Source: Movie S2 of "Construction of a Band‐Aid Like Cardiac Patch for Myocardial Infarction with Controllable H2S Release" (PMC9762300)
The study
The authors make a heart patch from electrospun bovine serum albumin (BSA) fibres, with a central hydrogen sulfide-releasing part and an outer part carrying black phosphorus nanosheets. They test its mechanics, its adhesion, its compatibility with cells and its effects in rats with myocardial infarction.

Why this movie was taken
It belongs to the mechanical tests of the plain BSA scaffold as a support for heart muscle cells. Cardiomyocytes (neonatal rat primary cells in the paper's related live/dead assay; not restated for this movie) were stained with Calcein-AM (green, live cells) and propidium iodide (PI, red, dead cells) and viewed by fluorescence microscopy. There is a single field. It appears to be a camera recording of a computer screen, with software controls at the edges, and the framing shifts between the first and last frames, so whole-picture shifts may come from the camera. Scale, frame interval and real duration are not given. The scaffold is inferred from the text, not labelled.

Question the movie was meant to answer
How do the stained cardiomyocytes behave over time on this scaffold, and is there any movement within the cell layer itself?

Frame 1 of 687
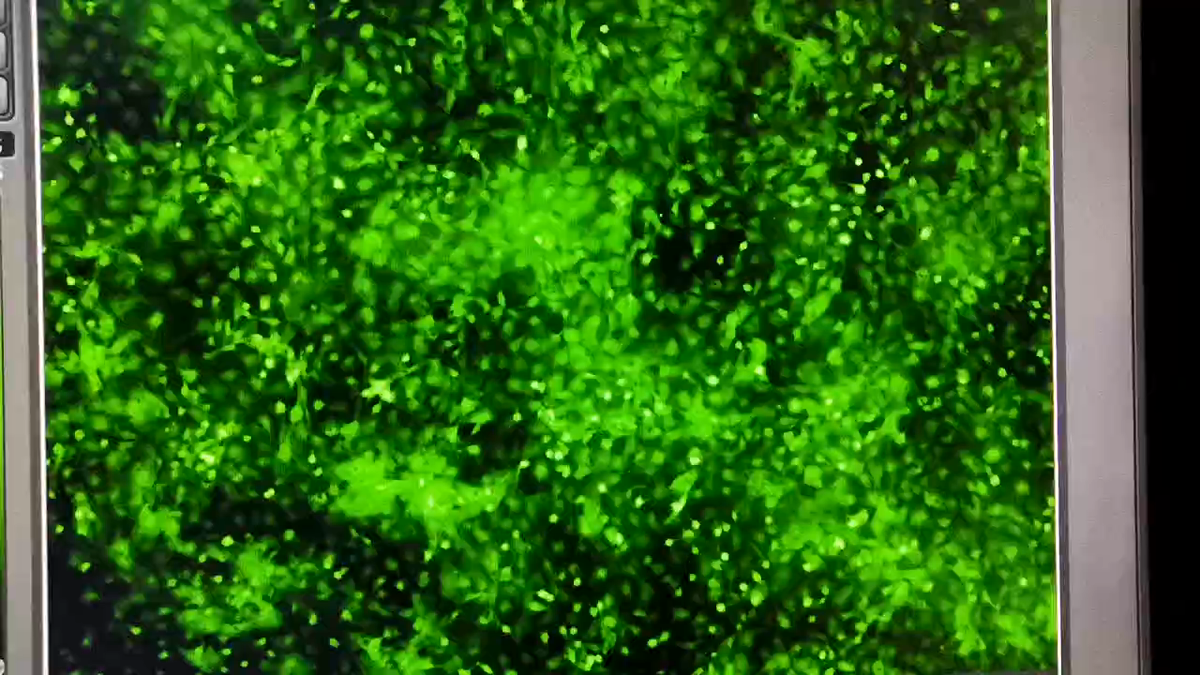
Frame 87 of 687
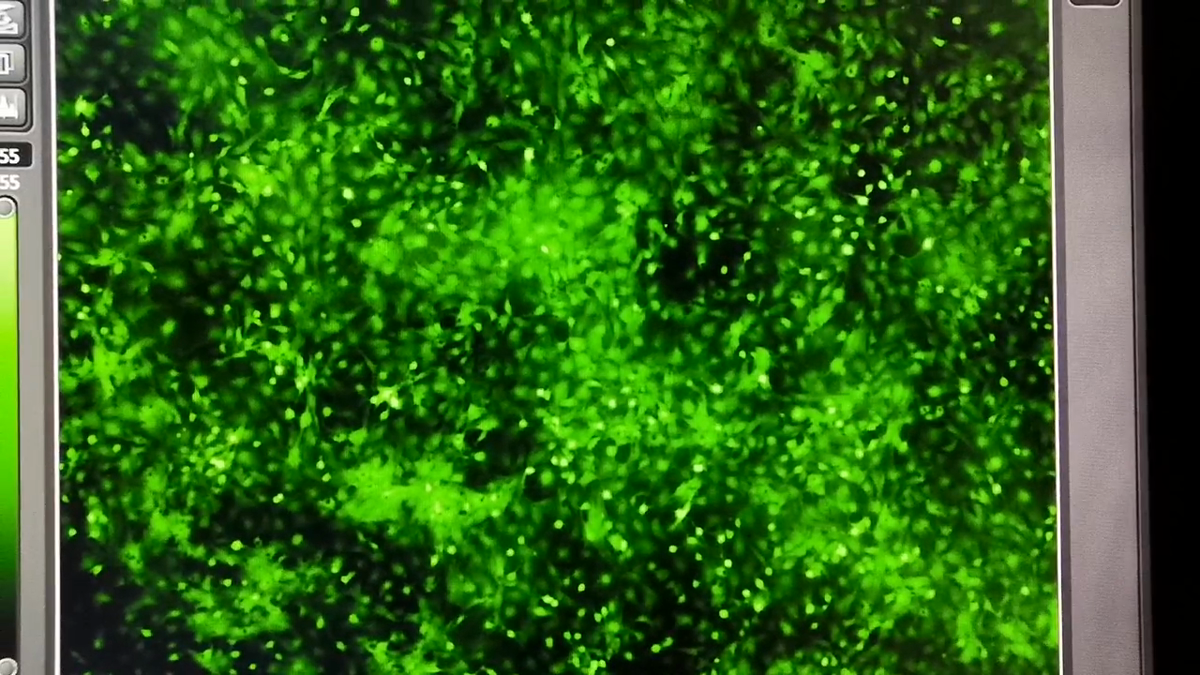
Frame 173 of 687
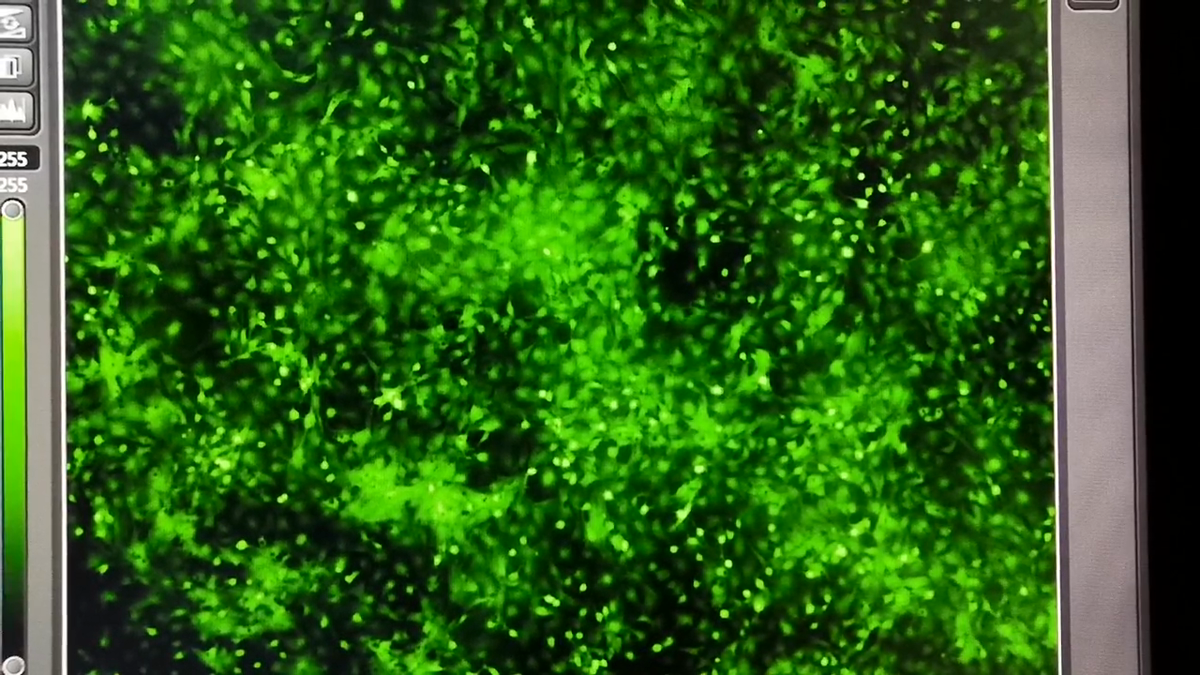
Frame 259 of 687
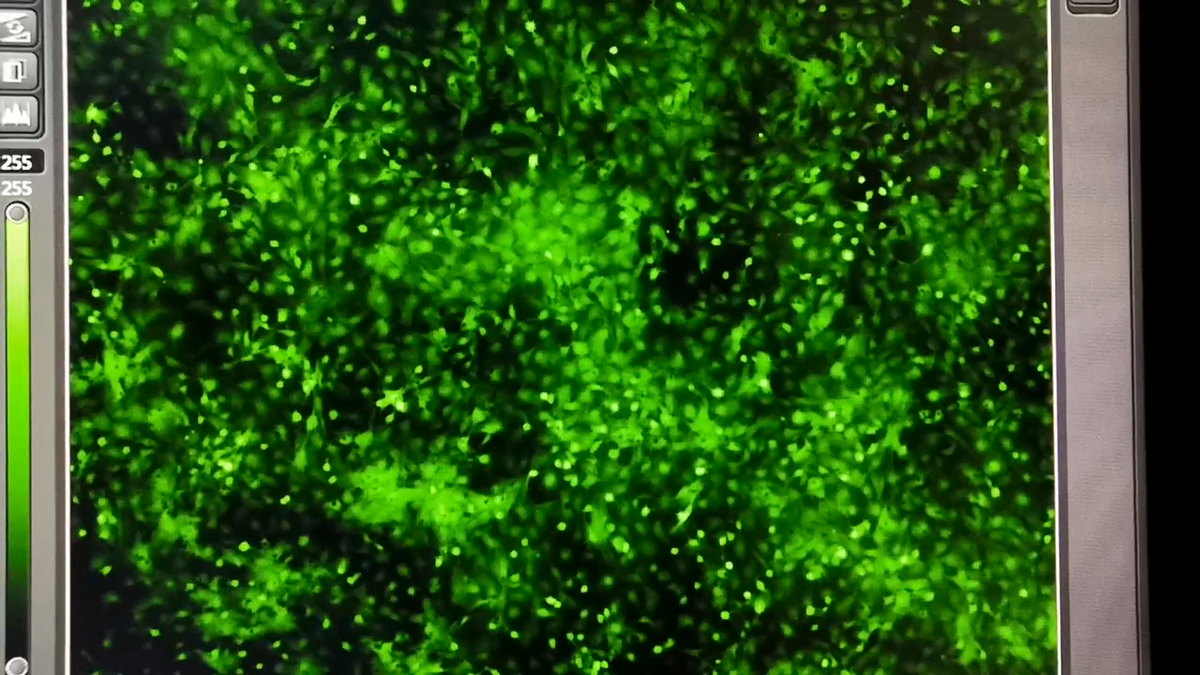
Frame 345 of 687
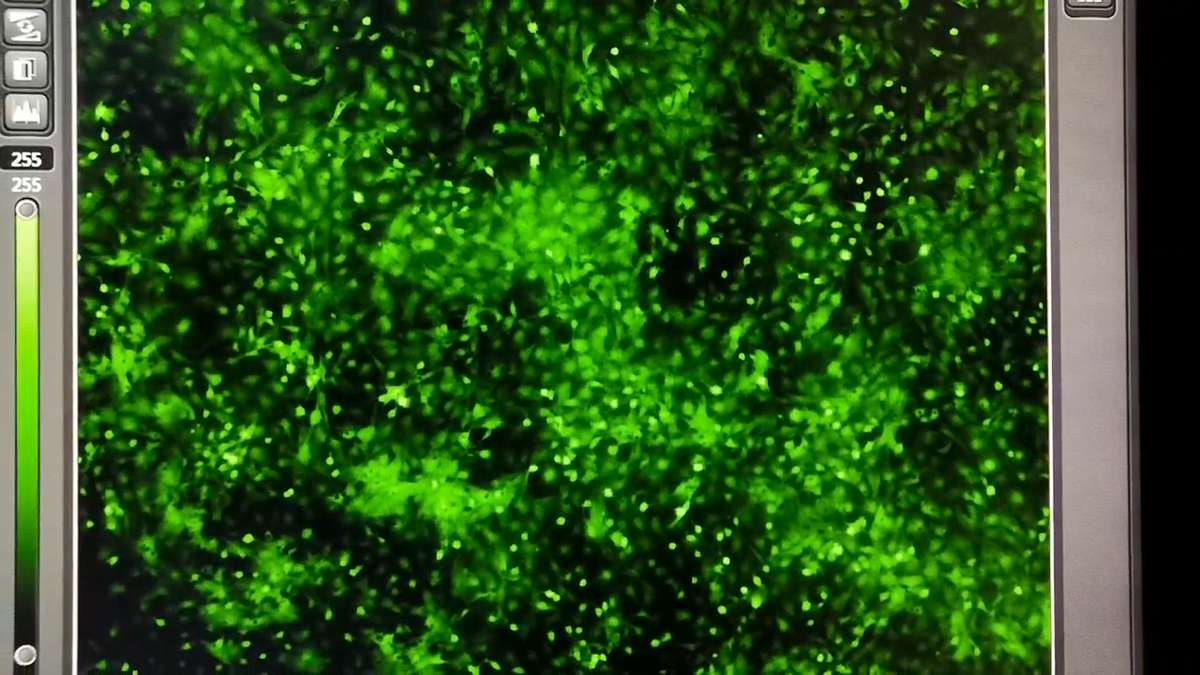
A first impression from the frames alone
Out-of-focus calcein glow sways rhythmically while focused cells hold still. My frame-by-frame notes record about 20 swings in which one flank of the central patch brightens as the other dims. The ring-like pair, branching chain and star-shaped cluster keep their spacing throughout. Calcein does not report calcium, so opposite flank changes suggest blurred labelled material being displaced. Established: coupled neonatal cardiomyocytes beat spontaneously and can pull a compliant mat. Inference: a beating sheet or mat lies at another depth, mechanically separate from a pinned or quiescent focused plane. The main rival, which my earlier notes missed, is video encoding. The early spacing of 29-30 frames resembles a common keyframe interval, and a codec can let smooth low-contrast areas lag or drift while sharp edges stay locked. The contact sheets are too sparse to resolve one cycle.

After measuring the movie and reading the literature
Blurred glow beats; focused heart cells barely move
In this one movie of stained living heart cells, a blurred glow shifts about two pixels back and forth in 20 heartbeat-like cycles, while only 1 of 590 sharply focused cells moves by more than 0.3 pixel with it.

Movie S2 shows heart cells stained green for life, filmed from a microscope screen. The first reader thought that a blurred glow sways while sharp cells hold still, and worried that video compression made it. The tests that would settle the cause (focusing in depth, blocking contraction, raw capture) cannot be run on this file.

The sway is real. With frames aligned on the sharp cells, the two flanks of the central patch brighten and dim in opposition (r = -0.987) for 20 cycles. Ten of ten other regions keep the same rhythm. Each cycle has a quick stroke (14 frames) and a slower return (20), as a muscle twitch would.

The difference between blurred and sharp is real too, but not absolute. Coarse light shifts about 2 pixels at the patch while fine detail stays near noise. Of 590 focused cells, one swings reproducibly by more than 0.3 pixel. At a finer threshold 43 of 590 swing by more than 0.05 pixel, against 1 expected from noise, and smooth glow spilling over them does not explain it. Some focused cells therefore twitch slightly or are weakly coupled.

Compression is unlikely: intervals range from 28 to 42 frames, static screen parts show no matching pulse, and the pattern stays on the same cells after the camera is re-aimed. Proportional changes in illumination do not fit, although one region fits no simple model and a 1% whole-field brightness swing is unexplained.

Movie S1 repeats the beating but not the split. There the focused fibres themselves shift 2-4 pixels at each of 13 complete irregular beats, judged against the mouse pointer. Filming a screen therefore does not freeze sharp detail. By inference, a beating layer lies out of focus in S2, and the focused cells sit on something that hardly follows: the dish, or a pinned face of a thick mat. The movie cannot choose.

The authors report 'pulsation' here and say that the scaffold matches contraction. I found no plot of it, and the live/dead figures are stills. Synchronous beating on fibre meshes is known (PMC4370870), and stacked sheets can beat apart until they couple (PMC5343287). What remains new is one measured field in which the pulsing is carried by blurred light and the clearly seen cells barely take part. A focus series would settle where each layer lies.

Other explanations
Percentages are judgements and the rivals are not all exclusive.
1) Video encoding or keyframes: about 3%. For: early intervals of 28-32 frames are near a common keyframe spacing. Against: later intervals are 32-42; bezel, border and fine texture show no matching period and do not follow the swing (|r| at most 0.16); the pattern stays on the same cells after re-aiming; sharp detail in S1, also a filmed screen, moves 2-4 px. Not run: keyframe list.
2) Camera motion: about 1%. Panel and sharp cells stay together to 0.06 px; correlation of camera y with the rhythm is inconsistent (0.50, -0.33, 0.15), though 0.50 in the first stretch goes the other way.
3) Changing illumination: about 3%. Opposite signs on opposite flanks; not proportional.
4) Depth movement or curvature of the blurred layer, alone or with sideways movement: about 30% as a contributor; not excluded.
5) Labelled layer pulled passively by beating tissue elsewhere: about 15%; still driven by beating.
6) One thick mat with a pinned or slightly moving focused face, instead of two supports: about 35%; fits the 43 slightly moving cells at least as well.
7) Live-view denoising holding sharp detail still: about 4%; needs raw capture.

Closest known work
Nearest by system: PMC4370870 (opened, passages): neonatal rat cardiomyocytes on electrospun spidroin meshes contract in synchrony, read from pixel intensity at several sites. Same: cells, fibre mesh, readout. Differs: meshes on coverslips; no moving-versus-still layers in the passages read.
Nearest by idea: PMC5343287 (opened, passages): stacked human cardiac sheets seen in depth by OCT; lower sheets beat and passed the beat to upper sheets 'occasionally, but not always' before coupling. Same: layers that need not move together. Differs: construct, and depth measured directly.
PMC10295015 (opened, passages): hiPSC cardiomyocytes on suspended fibres, beating rate from fluorescence intensity; authors speculate that a rigid support resists contraction. Differs: no two-layer record.
PMC9762300 (source, opened, passages): same movie; says cells pulsate.
PMC6224482 (not opened, search result only): motion artefacts in fluorescence of contracting hearts; a lead only.
Left as new: the measurement, in one movie, that the pulsing is carried by blurred light while focused cells barely follow.

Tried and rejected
Keyframe signature: none matching (every second frame only). Camera shake: rejected. Proportional illumination: rejected. Glow leaking into the cell tracker as the cause of small cell swings: smooth added glow gives only 0.004 px and 0 of 590 reproducible cells, so not the explanation, although real and leak directions correlate (r = 0.48-0.54); finer-textured glow was not tested. Travelling wave: lags at most 1.4 frames, below the 2-frame sampling. Whole-sheet convergence: divergence negative (-0.11 to -0.13 px per 100 px) but vectors patchy, not claimed. Coarse/fine split in S1: misleading, because registration followed the moving fibres; first pointer box missed the pointer, corrected in a check. Slower beat after about frame 175: coincides with a drop in displayed brightness (gain 0.97, offset -10); no rate claim with unknown frame timing. No search returned this two-layer observation in calcein movies.

